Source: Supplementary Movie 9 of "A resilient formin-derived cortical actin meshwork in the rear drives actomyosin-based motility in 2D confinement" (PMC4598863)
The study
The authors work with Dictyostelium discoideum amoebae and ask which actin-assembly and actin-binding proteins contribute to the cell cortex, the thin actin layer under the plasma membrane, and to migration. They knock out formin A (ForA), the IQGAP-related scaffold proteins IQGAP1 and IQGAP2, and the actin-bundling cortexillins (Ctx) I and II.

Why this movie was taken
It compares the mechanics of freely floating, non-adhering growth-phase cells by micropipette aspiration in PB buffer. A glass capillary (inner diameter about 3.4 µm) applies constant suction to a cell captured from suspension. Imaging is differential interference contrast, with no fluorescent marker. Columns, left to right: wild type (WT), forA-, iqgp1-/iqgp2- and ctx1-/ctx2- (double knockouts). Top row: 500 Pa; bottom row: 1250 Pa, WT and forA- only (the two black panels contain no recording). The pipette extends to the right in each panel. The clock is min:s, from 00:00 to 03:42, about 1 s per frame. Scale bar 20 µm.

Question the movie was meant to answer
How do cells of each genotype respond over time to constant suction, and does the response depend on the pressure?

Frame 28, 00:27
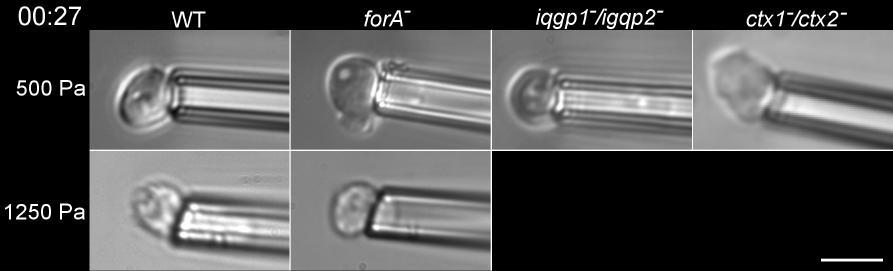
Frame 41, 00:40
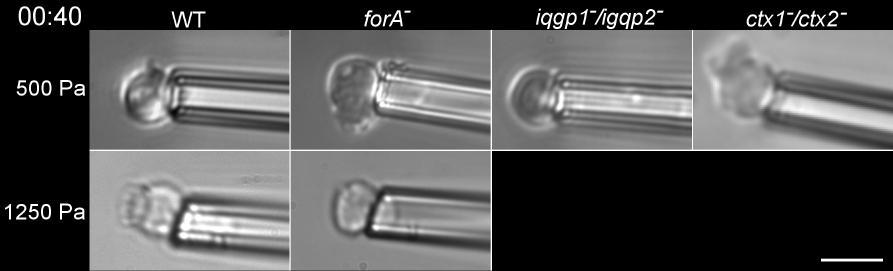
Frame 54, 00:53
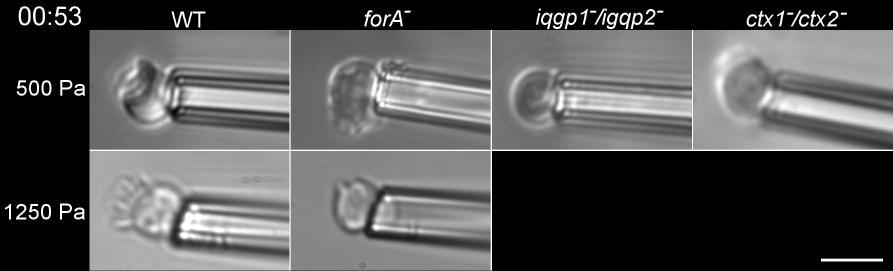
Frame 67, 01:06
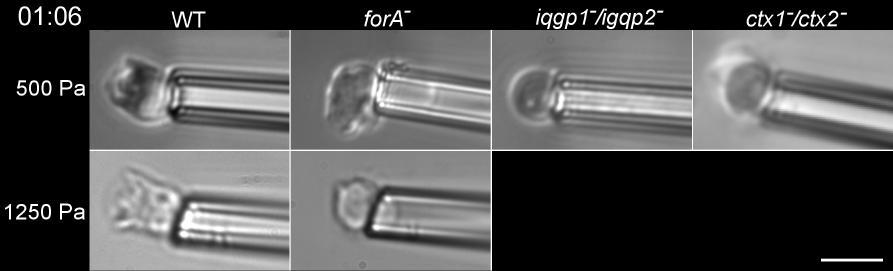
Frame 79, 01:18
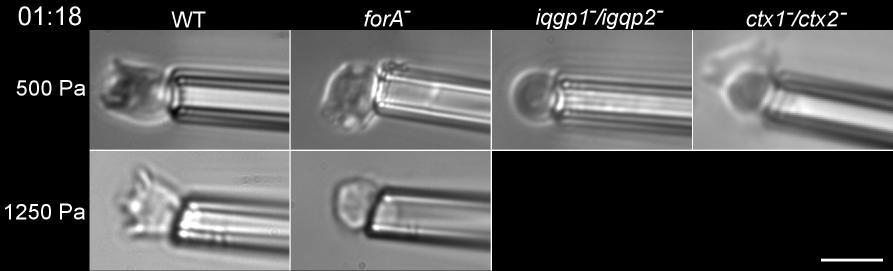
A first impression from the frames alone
ForA- tongue advances by stick-slip jumps, with the advances coming closer together before it retracts. Seen: the front jumps near 00:16, 01:02, 01:43, 02:01 and 02:14, mostly by 1-2.5 µm within about a second, with long holds between. The intervals are about 46, 41, 18 and 13 s. After a hold the tongue withdraws from about 23 to 11 µm, then jumps again by about 3.4 µm near 03:23-03:25. After the 01:02 and 01:43 jumps the front becomes a clear transverse line. Inference: membrane may detach repeatedly and be caught by a rebuilt cortex. Shortening intervals could mean cumulative weakening of attachment, until a contractile response resets it. The forA- defect would then be in membrane-cortex attachment or cortex renewal as much as in bulk stiffness. With five events in one cell, the trend could be chance, and some creep occurs near 02:01-02:11.

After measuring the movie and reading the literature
Sucked-in amoeba tip advances in sudden jumps
In one mutant amoeba held by gentle suction in a glass tube, the tip inside the tube made eight sudden forward jumps over about three and a half minutes, with creep and pauses between them, and a normal cell under stronger suction made a few similar jumps.

What is missing comes first. The cause of these jumps cannot be decided from this movie: there is no actin or membrane marker, no pressure record and no treated glass, and one cell per condition.

What is seen is firm for that cell. The tongue of a cell lacking formin A, held at 500 Pa, made eight abrupt forward jumps between frames 16 and 206. All eight exceed every one of 109 control frame pairs in at least one part of the front. The pipette is still and the cell body outside shows no break at any of them, so they are not cuts or drift. Three of the eight are small and disappear under a stricter threshold.

The claim that advances come closer together does not hold. Counting the jumps the first reader missed, the gaps are 46, 41, 18, 9, 4 and 28 s (P=0.14); stricter counting gives 46, 41, 18 and 41 s (P=0.28). Holds are partly right: some stretches are flat, others creep, and 56% of the advance in frames 15-136 is not in jumps.

The front usually moves unevenly: seven of eight jumps differ across the width more than any control pair. Only two, both small, leave one side still. I first described jumps alternating between sides; the lane measurements contradict this, since the lower side moved most in four and the upper side clearly most in one, poorly matched.

The wild-type cell at 1250 Pa made two clear jumps and one probable one, and later withdrew. Jumps therefore do not require loss of formin A. Whether the mutant yields at lower suction is untested.

Repeated membrane-cortex separation with new cortex is my leading explanation (45%), mainly because the nearest paper opened, on aspirated human stem cells, shows it with an actin marker. Against it, no old cortex line could be made out behind the front after the jumps. Edge pinning on the glass is close behind (35%).

The source paper reports the longer initial projection and the later active withdrawal. I found no jumps in the passages read, Fig. 5, the movie legend or the supplementary text. Against Fig. 5b the movie's bar appears to overstate lengths about 1.9-fold, and the clock may differ, so absolute sizes and times are uncertain.

Next: fast imaging with both markers, coated glass, a pressure record and many cells of each genotype.

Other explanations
1. Pinning or friction of the tip's edge on glass (about 35%). Untested: needs passivated glass. For: 7 of 8 jumps uneven, skewed or split front before the large ones, no cortex line left behind. Against: smooth withdrawal, though a receding edge may behave differently.
2. Suction pressure fluctuations (about 12%). Untested: no pressure record. Against: still pipette, quiet body; 2 of 8 jumps leave one side still, which uniform pressure would not readily do. The two largest, involving the whole front, are less protected.
3. Dropped frames, editing or focus (about 5%). Against: 8 of 8 jumps without a body discontinuity.
The remaining few per cent is for causes not listed.
Add-on claims: cumulative weakening shown by shortening intervals is not supported (P=0.14-0.28). A ForA-specific attachment defect is not supported: n=1 cell per condition and WT at 1250 Pa jumps.

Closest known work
Nearest opened: PMC4255193 (selected passages): human mesenchymal stem cells in a micropipette; blebs give a sudden rise in aspirated length, LifeAct shows cortex detachment and reformation, some cells 'multi-bleb'. Same: sudden advances during aspiration. Differs: pressure stepped up, mammalian cells, actin marker. Left as new: a series of jumps at constant suction in Dictyostelium, usually uneven across the front.
PMC2932608 (Brugués 2010): could not be opened; from memory it describes repeated detachment and retraction of amoebae under suction, which would reduce novelty; a lead, not checked.
PMC4407260: could not be opened.
PMC9037949 (passages): Dictyostelium blebs start at local cortex gaps under agar; no aspiration experiment in passages read.
PMC12699424 (abstract only): talin A and bleb size; no aspiration.

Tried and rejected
Splices or dropped frames: no body discontinuity at 8 of 8 jumps. Drift: rejected. Shortening trend: fails at every threshold with enough events to test. Alternating sides (my first report): contradicted by lane shifts, withdrawn. Cortex line left behind: sought, not clearly found. Automatic tracking of the WT 1250 Pa front took the wrong band; profile matching was used instead. The WT profile changes at 125->126 and 126->127 are brightness changes with no advance of the mean front. The ctx1-/ctx2- and iqgp1-/iqgp2- fronts leave view or lose contrast; too little for step counts.

